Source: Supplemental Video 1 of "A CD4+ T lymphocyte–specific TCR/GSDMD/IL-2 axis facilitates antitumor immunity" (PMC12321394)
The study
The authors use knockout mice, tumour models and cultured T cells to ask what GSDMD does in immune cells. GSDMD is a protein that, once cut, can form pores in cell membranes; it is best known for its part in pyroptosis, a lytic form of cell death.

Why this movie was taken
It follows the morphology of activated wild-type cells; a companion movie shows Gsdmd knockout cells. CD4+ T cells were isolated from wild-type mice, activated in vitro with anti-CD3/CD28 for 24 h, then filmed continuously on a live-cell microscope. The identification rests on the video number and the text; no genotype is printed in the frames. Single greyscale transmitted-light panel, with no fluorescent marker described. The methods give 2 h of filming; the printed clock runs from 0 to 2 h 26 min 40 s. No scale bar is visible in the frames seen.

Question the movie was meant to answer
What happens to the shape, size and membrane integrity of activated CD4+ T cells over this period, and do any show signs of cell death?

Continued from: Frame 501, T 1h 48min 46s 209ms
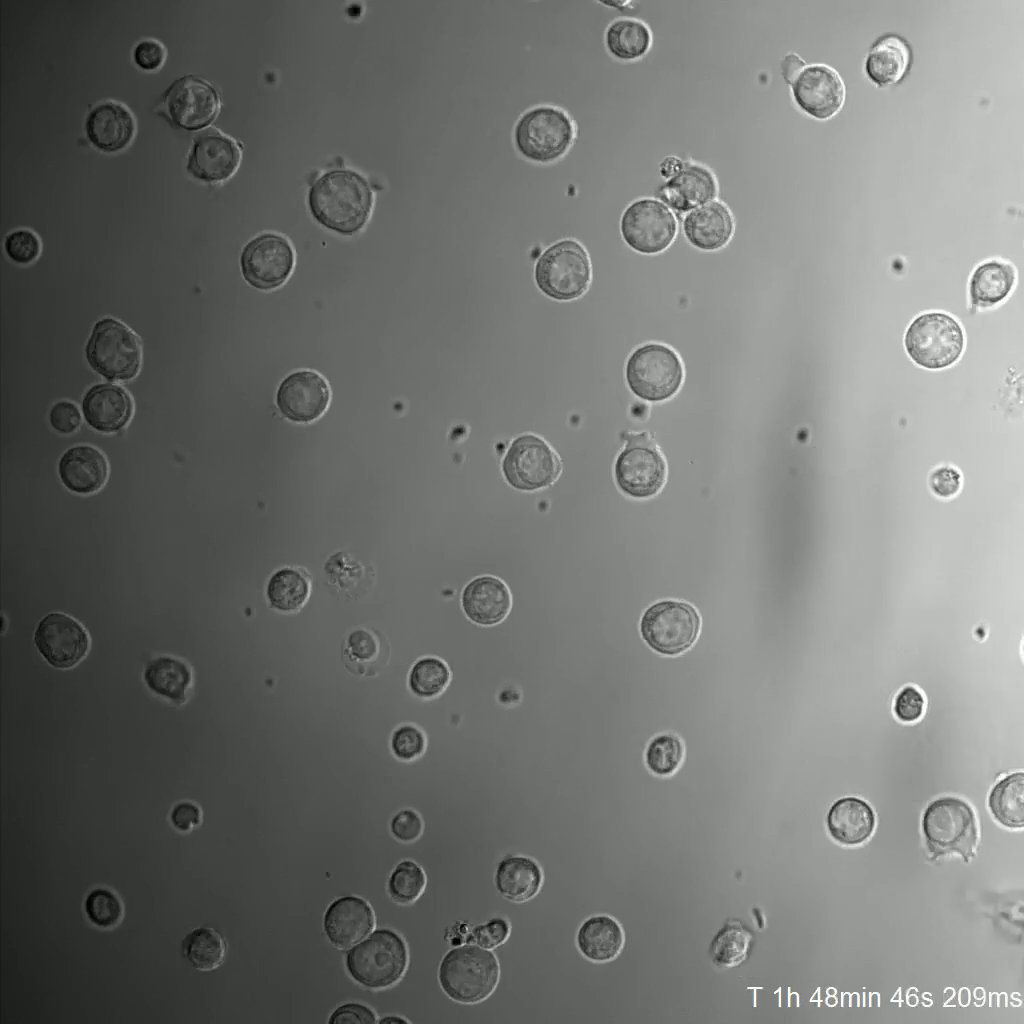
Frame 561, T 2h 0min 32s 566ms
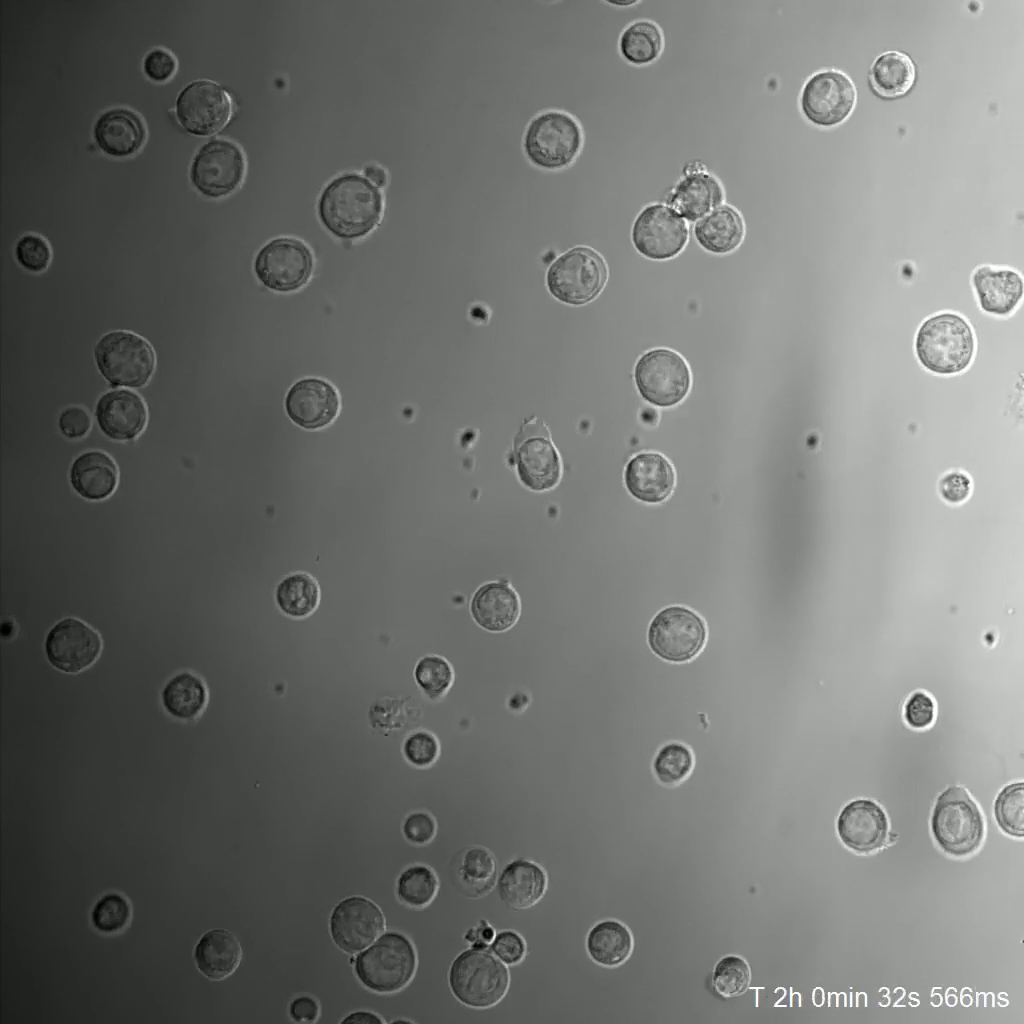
Two hours in, the blasts still contract and re-extend without lasting damage, and several open cases resolve. The far upper-right blast's bright crescent gives way to an even rim, and its neighbour withdraws the pale lobe within about 2 min, briefly grows another, then rounds up. Both lobes are therefore more likely reversible bulges than lytic ballooning. Another blast right of centre withdraws its squared flap, turns bright and compact and shifts its protrusion around its margin, but is smooth and textured again by about 1 h 59 min. Such rapid recovery probably reflects actomyosin contraction in cells that retain ion gradients and ATP.

At lower right, the blast snagged by the fibrous sheet loses its basal flap within about a minute and later raises an apical cap, so the contact did it no visible harm. A straight line inside it could be a nuclear fold or metaphase plate; I see no division. A central blast elongates behind a new ragged sheet.

The two ghosts drift on separately, one lodging beside a small cell and the other beside a blast near the lower pair. The first can be followed back to about 25 min, so this collapsed state lasts over an hour and a half without the body dispersing. The two small dense cells remain unchanged, and I see no clear bursting.

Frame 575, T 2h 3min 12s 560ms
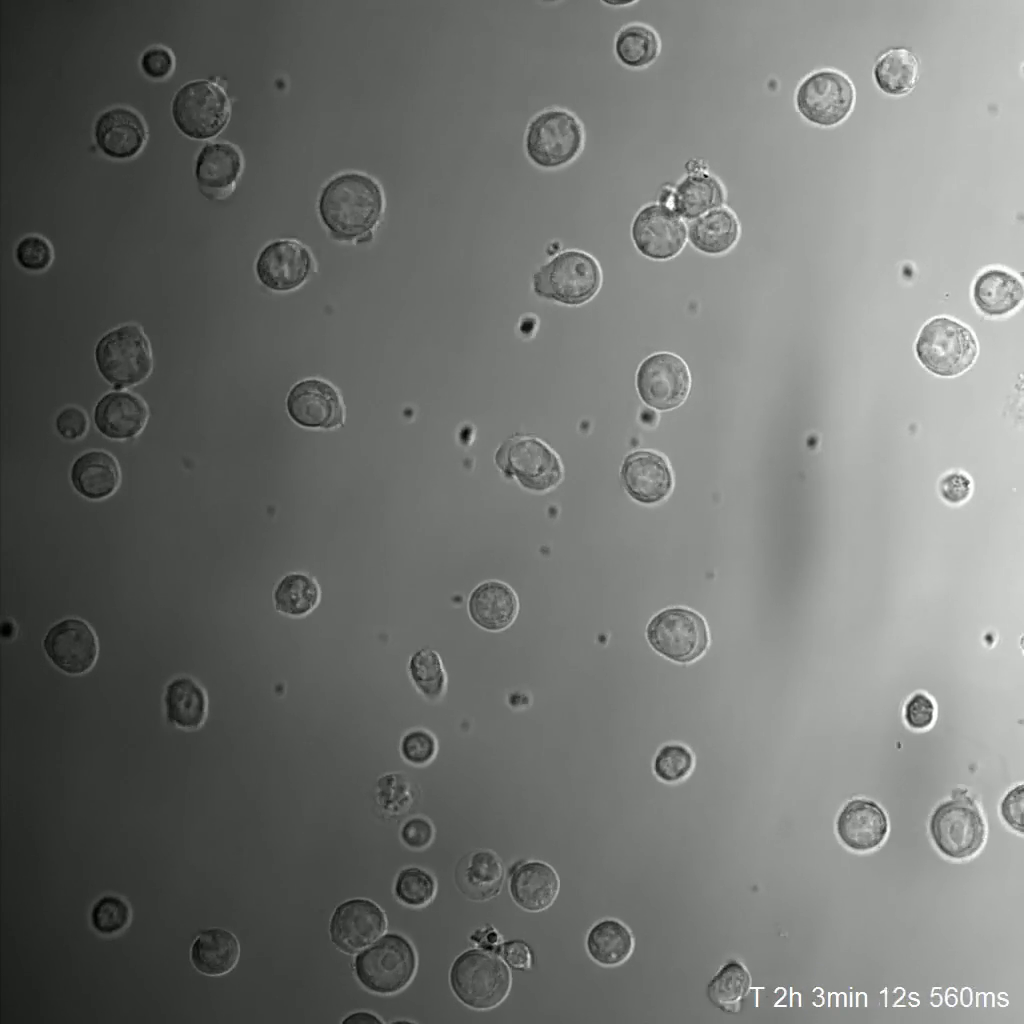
The settled cells keep changing protrusions within tens of seconds, which fits an intact membrane and a powered cortex. The central blast's ragged sheet becomes a smooth lobe by 2 h 1 min, then wraps around its flank, perhaps as actin growth gives way to pressure-driven bulging. The blast below the cluster grows a corner on one side and, about 20 s later, a broad lobe on the other; it has switched sites or rolled.

Smaller cells join in. One beside a drifting remnant elongates and briefly extends a thin process, and another next to the multi-globule corpse becomes pale and teardrop-shaped. Such activity makes at least the first unlikely to be a shrunken, dying cell.

The lower-right blast reduces its cap to a small tuft. Its internal line now looks more like part of an oval contour, favouring a nuclear fold over a metaphase plate. An upper-left blast has a new pale cap, whose retraction matters. The remnant drifts on as granules in a faint round envelope; the two small dense cells are unchanged, and I see no bursting.

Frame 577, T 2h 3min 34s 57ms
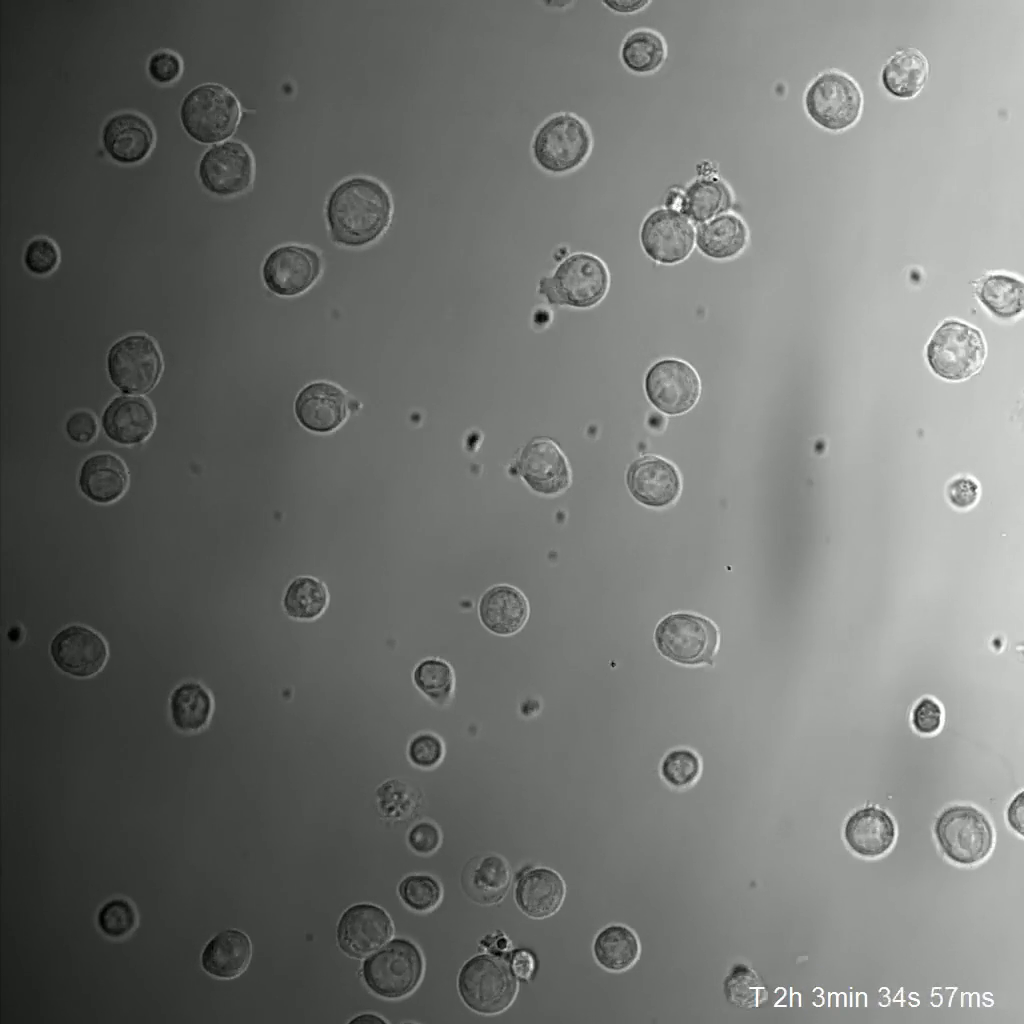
The blasts reverse their bulges within about 20 s, which fits cortical contraction in sealed cells rather than lytic ballooning. The upper-left blast has fully withdrawn its pale cap and is textured and rounded again, so that cap was most likely a reversible bleb or lobe. The central blast has also drawn in most of its wrapped lobe, and the lower-right blast has lost its tuft. Its internal line now reads as part of an oval contour, further favouring a nuclear fold.

Other cells start new protrusions. The smooth neighbour of the lower-right blast sprouts short spikes, and the right-edge blast becomes pointed and ragged. A blast right of centre widens a crescent of cytoplasm beside its off-centre nucleus and adds a spur, probably through local actin growth or pressure.

The small cell beside the multi-globule corpse turns compact and bright; contraction or tilting could explain this, but its recovery matters. The ghost and the two small dense cells are unchanged, and I see no bursting.

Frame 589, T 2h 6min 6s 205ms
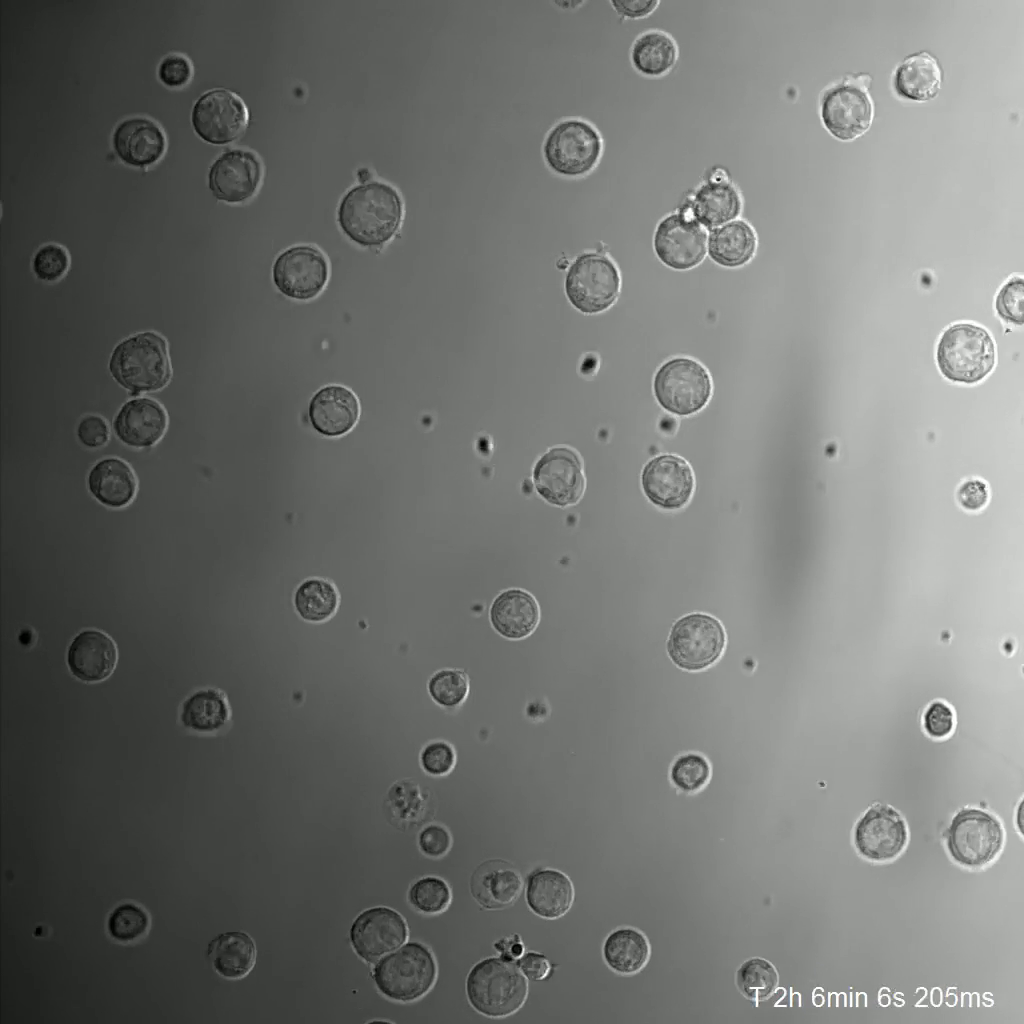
The blasts relocate their protrusions within about a minute, so cortical activity appears to be redirected rather than fixed at one pole. The blast left of the cluster draws in its flank lobe by about 2 h 4 min 25 s, spreads a broad sheet from nearly the opposite side by 2 h 5 min 15 s, narrows it to a tail, and ends round with a small tuft. Local actin assembly followed by contraction probably drives this, though rolling could add to the apparent switch. The central blast, meanwhile, keeps a shifting crescent of cytoplasm around its nucleus and ends with an irregular cap. The blast right of centre loses its crescent and spur, raises and withdraws a cap within about a minute, and is smooth again.

The compact, bright small cell beside the multi-globule corpse is now textured and teardrop-shaped with a pointed process, which argues against early death. The far upper-right pair's larger cell has narrowed and carries a lobed cap, still unresolved.

Both ghosts keep granules within pale envelopes, their clearer rims probably reflecting tumbling or focus. The two small dense cells are unchanged, and I see no bursting.

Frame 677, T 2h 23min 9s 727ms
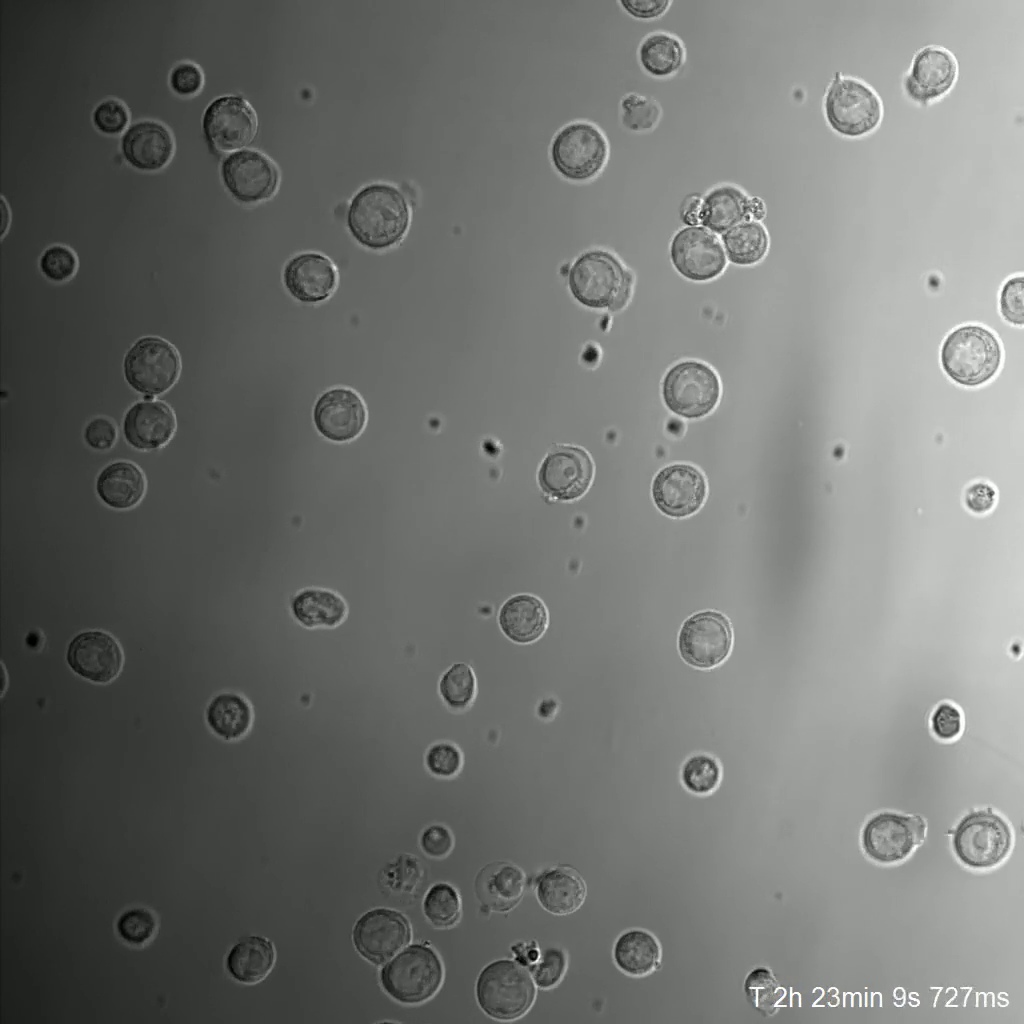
Seventeen minutes on, the blasts still move protrusive sites around their margins and recover from compact states, so most probably keep sealed membranes and a powered cortex. The central blast trades its cap for a side lobe at 2h 11min, a knobbed tail at 2h 14min, then rounds with a crescent of cytoplasm beside its nucleus. The blast left of the cluster shifts its lobe from top to flank, by local actin growth, bulging or rolling. An upper-left blast grows ragged processes, turns bright and compact, and is textured again by 2h 17min. In the far upper-right pair, the larger cell's lobed cap is gone, leaving a spike, so it was probably reversible. Its smaller partner behaves differently: a dark, blunt lobe on one side recurs or persists from about 2h 10min, so this cell may hold a more lasting polarity, perhaps a uropod.

Two granular bodies now flank the cluster's top cell, one of them having slid around its surface; they may be apoptotic fragments held there, and I see no uptake. A small cell on the left has become elongated and waisted, but has not split.

A pale remnant drifts in already collapsed. The small bottom-edge cell turns irregular, its fate open. The two small dense cells are unchanged, and I see no bursting.

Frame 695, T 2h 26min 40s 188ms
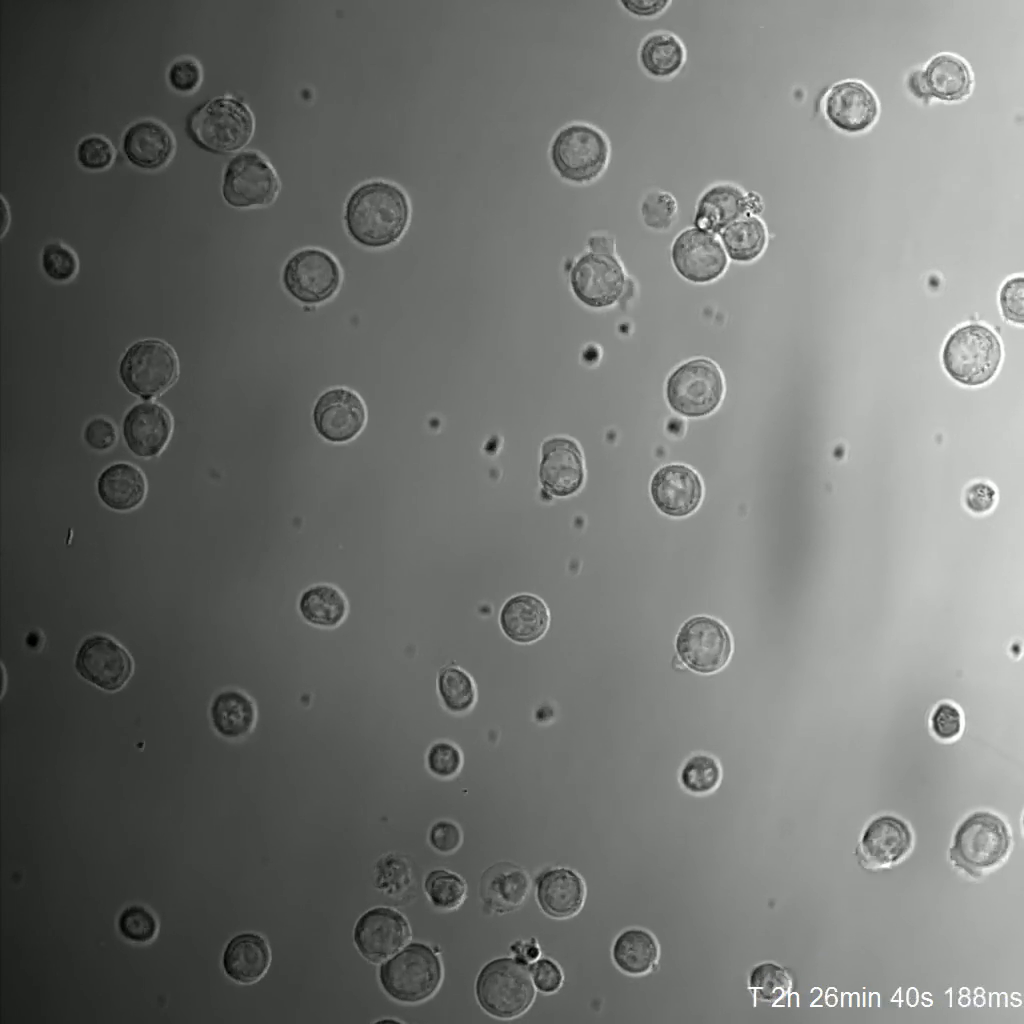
The blasts end the movie as they began it, raising and withdrawing protrusions within tens of seconds, so most probably still have sealed membranes and a powered cortex. The blast left of the cluster swaps its flank lobe for a large cap by 2h 23min 59s, is nearly smooth 50 s later, then grows two processes. The large upper-left blast raises and loses a lobed cap, bulges again, and ends smooth. Such reversals fit pressure-driven bulging or actin growth, then contraction. The smaller cell of the far upper-right pair is the exception: its dark, blunt lobe is still there, so not every extension is brief.

The waisted left-hand cell shortens undivided, so its waist was a shape change. The bottom-edge cell is rounder and textured, making early death less likely. One granular body at the cluster becomes a compact bright spot between cells; stacking or tilting could explain this, and uptake is not shown.

The ghosts stay collapsed, and the two small dense cells are unchanged. I saw no clear bursting throughout, but this cannot exclude GSDMD activity: in other cells short-lived GSDMD pores are removed and the cell survives [PMC12501301], and such pores would be invisible here.

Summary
One day after CD3/CD28 stimulation, CD4+ T cells form large, textured blasts among smaller, probably less activated or dying cells. From 0 to 3 min, blasts raise and withdraw sheets, tails and blunt lobes within tens of seconds. Local actin assembly or pressure-driven bulging, followed by myosin contraction, probably drives these cycles. Each cell keeps its own timing, and protrusion sites often shift around the margin. Several cells turn compact and bright but recover, as at 2 min 36 s.

Between about 10 and 35 min, loosely held cells and corpses drift past settled blasts on broadly similar headings, so movement there is not evidence of crawling. One pale, granular blast leaves the field after about 33 min, unswollen, its integrity unresolved. Another blast turns wrinkled and granular near 59 min and is smooth again by 1 h 4 min. Settled blasts keep remodelling through 2 h 26 min without visible division. Fibrous sheets, possibly debris or released chromatin, drift through from 1 h 4 min and again near 1 h 46 min without visible harm to the blasts they touch. Corpses with dense globules, some in pale envelopes, are present from the start. A granular ghost arrives near 25 min and a second near 1 h 32 min, both already collapsed. I saw no clear transition from living cell to ghost.

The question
The movie answers this partly. Trackable blasts change shape repeatedly but not lastingly in size: in nine settled blasts followed for two hours or more, rounded-up diameter stays within about 8% of its starting value. Their crisp outlines, retained texture and rapid recovery (2 min 36 s; 59 min to 1 h 4 min; 2 h 3 min 12–34 s) suggest largely intact membranes. Death is present: globular corpses from 0 min suggest chromatin condensation, and ghosts from 25 min to the end suggest lost contents. Their onset and route were not captured. In the companion knockout movie, blasts also extend and retract and remnants and fibrous debris are also present, so these features do not by themselves point to GSDMD; I did not compare their frequency. Small GSDMD pores would be invisible, and in other cells short-lived ones are removed without killing the cell [PMC12501301].

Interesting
1. *Protrusions change sites.* Unstable polarity could let unattached blasts probe for contacts. I am confident that shapes cycle, but less so about site switching, since cells may roll. In primary CD8+ T cells, lowering Arp3 disrupts lamellipodia and favours balloon-like blebs [PMC7028084], so labelled F-actin and a membrane dye in immobilized cells, with Arp2/3 or myosin inhibition, would separate sheets, blebs and rolling.

2. *Some blasts stay in contact.* A left-hand pair remains together from 0 to 2 h 26 min, and three clustered cells lie side by side from about 18 min with granular bodies wedged between or against them. A lower pair forms near 25 min when a loosely held blast drifts against a settled one, so that contact is not recent division. Adhesion or debris bridging the cells could hold them. Contact is clear; its cause is a guess. LFA-1 blockade and DNase would test this.

3. *Ghosts keep granular bodies within pale envelopes.* One can be followed from about 25 min to the end, first beside a large upper-left blast and then, after drifting, among the lower blasts. This could be secondary necrosis with a slowly decaying membrane, which in human T cells did not need gasdermin E [PMC6288192]. I am fairly sure of its persistence, not its origin. Annexin V, a membrane-impermeant DNA dye, cleaved caspase-3 and cleaved-GSDMD staining, with knockout controls, would help separate routes.

